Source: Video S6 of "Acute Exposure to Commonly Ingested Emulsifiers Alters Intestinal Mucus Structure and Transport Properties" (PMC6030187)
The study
The authors expose collected pig small-intestinal mucus to one of two food emulsifiers, carboxymethylcellulose (CMC) or polysorbate 80 (Tween), or to maleate buffer as control, and track nanoparticles and swimming bacteria.

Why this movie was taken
It belongs to a set of six E. coli tracking videos (buffer control, CMC or Tween; each dosed to buffer or to mucus). The caption gives only the number; from the file order this is probably bacteria mixed with 1% Tween and dosed to mucus, but this is not confirmed. The bacteria are E. coli MG1655 carrying a GFP plasmid, filmed by widefield fluorescence, so bright spots are bacteria; no mucus stain is described for these videos. Coloured circles and lines appear to be computer-drawn tracks (ImageJ Mosaic plugin), with colours apparently only separating individual tracks. Single panel. Methods state 20 s recordings at 30 frames per second, but the file's playback timing is not confirmed. No scale bar or clock.

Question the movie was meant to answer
How do individual bacteria move in this condition, and how far and along what kind of paths?

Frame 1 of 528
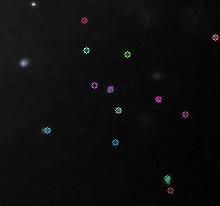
E. coli MG1655 cells, each made visible by plasmid-encoded GFP, are scattered singly through what is probably pig intestinal mucus dosed with Tween, though the unstained gel cannot be seen. In liquid, motile E. coli turn several flagella with motors driven by proton flow. Counterclockwise rotation bundles the filaments and pushes the cell along a fairly straight run, and a switch to clockwise in one or more motors loosens the bundle and lets the cell tumble to a new heading. Mucus resists this: its hydrated mucin network, with associated lipids and DNA, can obstruct the micrometre-sized body, snag flagella or bind the surface. An emulsifier might loosen or tighten that mesh, or act on the bacteria themselves, and path shape and distance should show how freely the cells move.

At this first moment the population is sparse, with about a dozen cells marked for tracking and no large clump, so crowding should matter little. Sharp spots alongside broad, hazy ones suggest that bacteria occupy different depths, so a cell may later vanish by leaving focus rather than by stopping or dying. No paths exist yet, so swimming, Brownian jiggling, drift and trapping cannot be told apart.

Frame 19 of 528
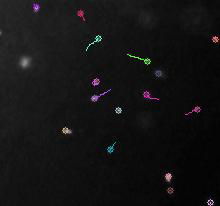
Many of the bacteria are now swimming under flagellar power. At least seven tracked cells advance on separate headings, while the cell at the centre and one near the bottom edge stay essentially in place. Bulk flow would carry neighbours together, and Brownian motion would rarely sustain such headings, so propulsion fits best.

The straightest paths, including that of the cell crossing the lower left, look like runs on a stable flagellar bundle. Its track restarts while the cell remains visible, so the line was lost by the software, not by the swimmer. One upper cell follows a curve, and another slows and bends away from its first heading, which could be a tumble or a deflection by mucin strands. A cell below the centre barely moves at first, then sets off, so its pause was reversible. The still cells may be snagged, adherent or non-motile. Whatever surrounds these bacteria, it permits short runs of several spot widths.

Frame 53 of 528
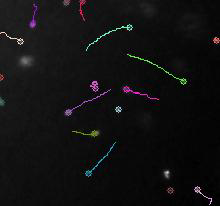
The swimming bacteria are mostly extending single runs rather than changing direction, so their flagellar bundles have probably stayed together over this interval. The cell right of centre travels farthest, at a nearly steady pace along a shallow bend, and the upper cell traces a smooth arc. Rotational diffusion, a nearby surface or soft mucin could bend such paths, although they do not all bend the same way. The runs now span many spot widths, longer than my earlier note suggested, so a tight mesh around these swimmers is unlikely.

Other cells behave differently. The cell at the lower right makes a hooked turn and then swims straight, consistent with a tumble. One left of centre draws a loop about a spot wide, perhaps tethered, confined or tumbling repeatedly. A cell near the top, almost stationary before, has set off. The central and lower still cells remain in place among active swimmers, pointing to local adhesion, snagging or lost motility.

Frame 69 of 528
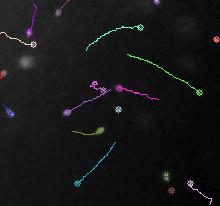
One bacterium frees itself from local confinement while another halts at the end of a long run, so individual E. coli are switching between exploring and staying put. The cell that was looping just left of centre breaks out on a short, jagged path, mostly in the second half of the interval. That weakens permanent tethering and favours transient trapping or repeated tumbling before a flagellar bundle re-formed. Its neighbour, which had swum a long straight path, barely advances; it may have been snagged or paused, or be swimming along the depth axis, since its spot is somewhat broad.

The cell right of centre still covers the most ground at a steady pace, and the cell near the bottom also persists, so nothing has slowed the whole population. The upper arcing cell straightens and slows near the end, which argues against constant surface-induced circling. One bacterium leaves at the top and others enter at the edges, while the central cell remains immobile.

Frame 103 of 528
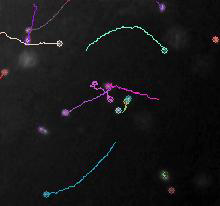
The population stays motile, and individual cells show how local any hindrance is. The swimmer that had crossed from the lower left reaches the immobile cell, skirts it and leaves on a new heading, slowing but never stopping; its track breaks as the spots merge, so its identity across the encounter is inferred. The immobile cell is not displaced, so it is probably held fast, or the two pass at different depths.

The lower-right cell makes a tight hook and loses its track, and a faint haze then appears nearby. It probably tumbled and swam out of focus. On the left, a two-lobed spot that came in from the edge keeps swimming inward as one elongated body.

The upper cell turns again, stalls, then speeds up, consistent with a tumble or brief resistance before a new run. Its path keeps curving the same way, so I leaned too hard on its straight stretch when arguing against surface circling, though other cells still curve oppositely. The farthest traveller exits at the edge, making its path a minimum. The left-hand cell that halted at the end of its straight run still barely moves.

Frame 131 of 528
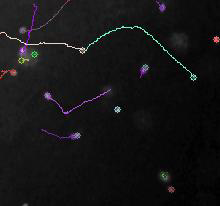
Runs and reorientations dominate this interval. The bacterium left of centre, which had ended a straight run, lingers for roughly half the interval, then leaves at a nearly right-angled heading. That fits a tumble, though the wait seems long for one, so its body or flagella may have been briefly held by the gel. The swimmer that skirted the immobile cell keeps a steady course, so that encounter left no lasting hindrance.

The upper swimmer now runs almost straight, so its earlier consistent curving was not sustained and surface circling looks less likely. Another cell in the upper left slows, bends and speeds up again.

Depth also matters: a different swimmer, which had slowed to a creep beside the centre, fades to a haze near where it lingered, and the formerly looping cell dims and loses its track. Both probably moved out of focus. The lower swimmer reaches the edge, while the central cell and the lower-right pair stay put, still consistent with adhesion or lost motility.

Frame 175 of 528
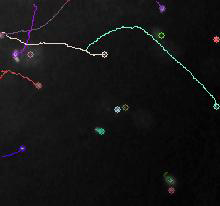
Propulsion still dominates among the mobile bacteria. Two swimmers left of centre, one leaving its right-angled turn and one heading the opposite way, pass almost touching and hold their courses, so any contact or shared fluid flow was too weak to turn them. The former's track later vanishes, but a faint spot remains beside another cell, so this is probably lost detection, not lost motility.

The upper-left cell hardly moves at first, then resumes its leftward course. Because the heading is kept, brief snagging or a motor slowdown fits better than a tumble. The cell that skirted the immobile one slows, then dims, probably leaving focus.

Below the centre, a two-lobed spot advances as a unit, perhaps an undivided daughter pair or two cells travelling together. At the lower right, one of the pair I called stationary creeps about a spot width while its neighbour stays put, which weakens firm adhesion for that cell and argues against bulk drift.

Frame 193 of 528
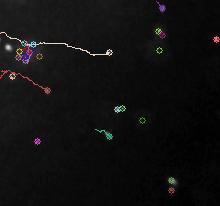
Mobile bacteria keep swimming while others idle or restart. The two-lobed spot below the centre barely advances for about half the interval, then leaves along its lower-right heading with both lobes still together. That fits a brief motor slowdown or a snag that gave way, and weakly supports an undivided pair over a chance encounter. The lower-left swimmer holds a steady course through a change of track label, and the left-hand cell that had passed the right-angle turner also continues straight. The long arcing swimmer exits at the edge, so its path too is a minimum.

In the upper left, two touching spots blend into one that moves up and left. They may be two cells swimming together, or one passing behind the other or out of focus. The markers beside them follow the halo of a defocused cell, so they are not a new cluster.

The stationary cells at the top, right and centre stay fixed, and the lower-right creeper has paused, so movement remains a property of individual cells rather than flow.

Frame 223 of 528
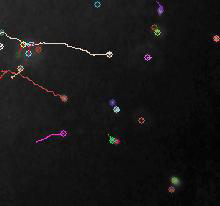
Swimming bacteria now advance at clearly different speeds, and stopping and starting remains specific to each cell. The lower-left swimmer goes farthest, bending gently without pausing, probably on an intact flagellar bundle. The left-hand cell on the straight, finely zigzagging path holds its heading more slowly; weaker propulsion, local drag or motion in depth could explain that. The swimmer on the long upper path, which had run nearly the width of a spot every few frames, comes to a standstill in focus. A cell near the left edge moves briefly, then nearly stalls.

The two-lobed spot below the centre also stalls after a short advance. Its lobes become separately marked and their shared axis turns, which fits a hinged daughter pair or two adhering cells, but does not show division. Repeated stop-and-go suggests intermittent snagging or motor slowing.

Beside the immobile central cell, a faint spot disappears, then one emerges on the other side and moves away. One swimmer probably skirted it or passed at another depth, though identity is inferred. A hazy upper-right cell shifts too, so motility extends beyond the focal plane.

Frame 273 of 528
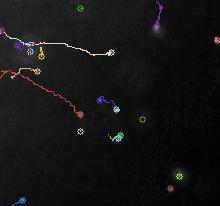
Individual bacteria trade places between swimming and waiting, so the stop-and-go is set cell by cell. The cell at the top, which had sat still since it swam in, sets off downward: its arrest lasted about 130 frames, far longer than a tumble, yet it had not lost motility. The cell that had stalled near the left edge stays put for about half the interval, then runs off at a changed heading, as expected if a snag gave way or a flagellar bundle re-formed. A newcomer at the lower left does the reverse, swimming in briefly and then halting in focus, so its stop is not simply a focus loss. The swimmer on the long upper path also stays halted.

The slow zigzagging cell keeps its steady course. Its path swings once every dozen or so frames by less than a spot width. E. coli bodies in liquid counter-rotate at roughly 23 turns per second (PMC12173490), so at the nominal frame rate ordinary wobble could appear this slow only through undersampling; tracking error may contribute. The cell beside the immobile central one makes less headway on a jagged path, consistent with frequent tumbling, hindrance or passive jiggling.

In the two-lobed spot, one lobe swings around the other with little net travel, favouring a joined pair pivoting about a snag. The swimmer to its left fades at the end of a run, probably leaving focus.

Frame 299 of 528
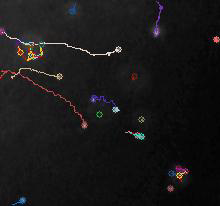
The two-lobed spot below the centre is swimming again. After pivoting with little net travel, it advances toward the right, first angling up and then slightly down, with both lobes aligned along the path. A snag that let go would explain the restart, and travelling together afterward strengthens the case for a joined pair. Its track restarts midway although the spot persists.

The cell that had stalled near the left edge now makes a nearly straight, steady run, as expected from a stable flagellar bundle. The swimmer halted on the long upper path also moves again, but at only about a third of its earlier pace, so its release is partial or its thrust is weaker. The slow zigzagging cell bends downward and loses pace. The jagged-path cell beside the immobile central one gains a little ground away from it, blurring and then sharpening. That net progress makes passive jiggling less likely and slow, unsteady propulsion with some depth motion more so.

The top cell that had restarted slows almost to a stop again, while the halted lower-left cell and the central cell stay put. Scattered markers around the hazy lower-right cell probably follow its defocus halo, not new bacteria.

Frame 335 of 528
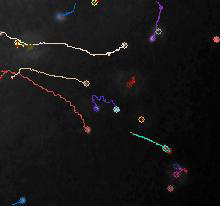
The two-lobed pair makes its longest uninterrupted run so far, so whatever held it earlier has let go. Both lobes stay aligned along a nearly straight course. Because they keep pace after one loses its marker, that loss is a tracking failure rather than a separation, and a joined pair with coordinated thrust remains likely. The cell that had stalled near the left edge also swims steadily and straight, consistent with a stable flagellar bundle.

The zigzagging swimmer, steady until recently, almost stops before creeping on to the right. Local drag, a motor slowdown or motion in depth could explain this. The jagged-path cell turns back and drops level with the central immobile cell, hazing and then sharpening. Its previous gain was therefore not sustained, though weak propulsion through depth still fits.

Near the top, a hazy cell turns and moves left, while the top cell that had restarted and slowed waits, then begins to move downward again. The halted lower-left, central and right-hand cells remain fixed, so nothing suggests bulk flow.

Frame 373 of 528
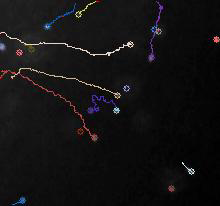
The bacteria show the full range from sustained running to near-standstill at the same time, so speed remains set cell by cell. The two-lobed pair keeps up a steady pace to the lower right, bending slightly downward; by the end its lobes are no longer resolved. One lobe may overlap the other or lie out of focus, so this is not clear evidence of separation. The cell that once stalled near the left edge continues its straight run past the central immobile cell, probably on a stable flagellar bundle. The top cell, twice halted, now swims steadily downward, so its second arrest was as reversible as its first.

By contrast, the swimmer on the long upper path still only creeps, as it has since its restart, and the jagged-path cell mostly jiggles before slipping left and dimming. The slow zigzagging swimmer to its lower left keeps inching onward, so its near-stop was not permanent arrest.

Farther left at the top, one cell sharpens as it swims down and left, suggesting motion in depth, and another enters on a similar heading. Shared flow is unlikely, since others move oppositely while the anchored cells stay put.

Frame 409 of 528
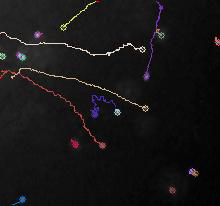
Propelled bacteria still cover ground, but several now slow or reorient. The cell that long ago stalled near the left edge goes farthest, straight past the central immobile cell. Its pace eases late in the run, perhaps from weaker thrust, rising drag or a tilt in depth. The downward swimmer on the right holds a steady pace. The cell creeping along the upper path turns down, then moves right again, as after a tumble or a slip around an obstacle.

At the lower right, what I take to be the two-lobed pair stops. Two markers reappear side by side, fitting lobes that were unresolved rather than separated. The zigzagging swimmer creeps, then nearly halts, while the jagged-path cell only jiggles.

A hazy cell at the left edge sharpens as it swims in. Several held cells, including the central, right-edge and lower-right ones, shift together downward and slightly right by less than half a spot width, but the lower-left one does not; soft gel creep is possible, though too small to explain the runs.

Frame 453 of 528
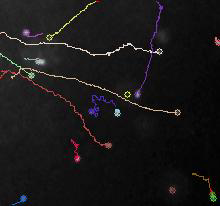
Stopped bacteria are starting again, so their arrests were interruptions of swimming rather than loss of motility. The two-lobed pair at the lower right swims right and downward, slows around mid-interval, then turns steeply down. Its long axis swings with the heading, so it still acts as one body; a tumble or a deflection by mucin could produce the turn. The zigzagging cell sits still for about half the interval, then creeps right. The upper-left swimmer coming down from the top nearly pauses but resumes its heading, which suggests a brief snag or motor slowdown.

Left of the zigzagging cell, another sharpens while wriggling downward under what is probably weak thrust. The held central, right-edge and lower-right cells keep almost exactly their new positions, so the shared shift seen last time was one small event, as if the gel there had slipped and settled, and not a continuing flow.

The farthest runner regains its pace, so its slowing was temporary. Near the left edge, another elongated, possibly paired body rocks as it advances slowly, while a newcomer passes below it on a straight run.

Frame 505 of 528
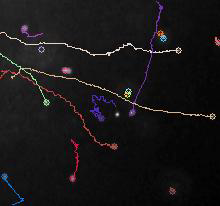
Long-idle bacteria can still swim: the lower-left cell, halted since it arrived, waits for nearly half the interval, then runs straight up and left after turning through roughly 110 degrees from its old course. Its stop had lasted about 225 frames, several seconds at the nominal frame rate, so a tumble alone cannot account for the wait; release from a snag followed by re-formation of the flagellar bundle fits better. In hydrogel packings, trapped E. coli keep reorienting until the bundle loosens and re-forms in a new direction (PMC6502825). The long stop was therefore not permanent adhesion or lost motility.

The downward-wriggling cell speeds up onto a smoother path, as expected if its bundle became more stable. The farthest runner keeps its pace and heading toward the right edge, while the newcomer below the elongated body bends steadily downward. That body advances as one, its axis still rocking. The swimmer crossing the right side continues downward but more slowly than its average earlier pace. In the upper left, the swimmer from the top loses its track as it enters the haze of a defocused cell, and its neighbour bends upward and stalls in focus.

The two-lobed pair exits at the lower-right edge, so its path is a minimum. The central cell loses only its marker; it remains fixed while the jagged-path cell shifts toward it.

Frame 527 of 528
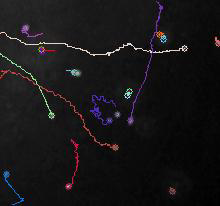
The bacteria end the recording still swimming in very different ways. The farthest runner leaves at the right edge without pausing, so its path is a minimum, and the newcomer on the left continues its downward run. The elongated body advances right with its long axis along its path, as expected if its parts are joined and thrust together. The downward-wriggling cell creeps, then speeds up and bends left, which suggests reversible hindrance or fluctuating thrust, while the long upper-path swimmer keeps its slow, even pace. The lower-left cell's fresh run has already stalled and begun to turn.

The jagged-path cell curls back toward the central immobile cell, almost closing a loop: much wandering, little displacement. The straight line in the upper-left haze is a marker jumping, not a swimmer.

Overall, this movie shows long smooth runs alongside stop-and-go, zigzagging and fixed cells, pointing to patchy hindrance or cell-to-cell differences. Without the matching controls, it cannot show an emulsifier effect.

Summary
Motile E. coli swim by bundling rotating flagella; bundle disruption lets them tumble and re-aim. Here, several GFP-carrying cells were already swimming by frame 19, and smooth runs lengthened by frame 53. At frame 103 one had drawn a long arc, while another passed the immobile central cell and left on a new heading. From about frame 175, stop-and-go behaviour stood out: individual bacteria halted, restarted or turned while others kept running. The top cell sat still from about frame 88 to 218, the long upper-path swimmer from about 191 to 265, and the lower-left cell from about 249 to 476; all three moved again. The two-lobed pair, which had swum in from the left edge before frame 60, stalled near 205, pivoted by 273, ran from about 275, stopped again at about 375–410, and left the field by about 470. Headings differed throughout, so propulsion, not flow, carried the swimmers. Around frames 370–410 held cells at the centre and right shifted together by less than half a spot width while the lower-left one did not, so local gel movement is likelier than stage drift. Surrounding structure probably hindered some cells, but the mucus itself was invisible.

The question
Partly answered. Individual bacteria show smooth straight or curved runs (frames 53, 103), runs broken by stops and turns (191–335, 505), finely zigzagging paths (223–527), or near-immobility throughout. The farthest single run starts near the left edge and leaves at the right edge just before frame 527; the longest surviving track also crosses most of the field, stopping at about 191–265, then creeping and only partly regaining speed. The jagged-path cell almost closes a loop around little net displacement. Absolute distances and speeds cannot be given without scale or confirmed timing. Tracks are minimum, flattened records because cells leave the field or focus and tracks break. In the companion video that the same file order would make the mucus control, only 18 of 57 long tracks reached two spot widths from their start, against 27 of 41 here, and those 18 moved about a third as fast. That is one clip each with unconfirmed treatments, so it hints at freer swimming here but does not establish an emulsifier effect.

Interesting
Long arrests are reversible. The lower-left cell restarts after about 225 frames with a turn of roughly 110 degrees, whereas the top cell restarts close to its old heading. In hydrogel packings, E. coli alternates between directed hops and traps in which it reorients until it escapes (PMC6502825); snagging in mucin could act likewise, but motor slowing is not excluded. I am confident of the restarts, unsure of the cause. Label flagella and mucin, and compare arrest durations with a smooth-swimming cheY mutant and a non-motile motA mutant.

The two-lobed body pivots, then runs with both lobes aligned. It may be an undivided daughter pair whose shared flagella drive it, or two adhering cells. I am moderately confident that it is joined. Membrane and flagellar dyes at higher resolution would show a septum or a common bundle.

Some slow swimmers trace fine zigzags, one while curling through a wide loop. The clearest swings once every dozen or so frames, slower than the roughly 23 turns per second of a freely swimming E. coli body (PMC12173490). Ordinary wobble would therefore have to be undersampled; slowed body rotation, unsteady thrust or tracking error could also cause it. My confidence is low. Fast three-dimensional tracking with labelled flagella, at known distances from the glass, would separate these.

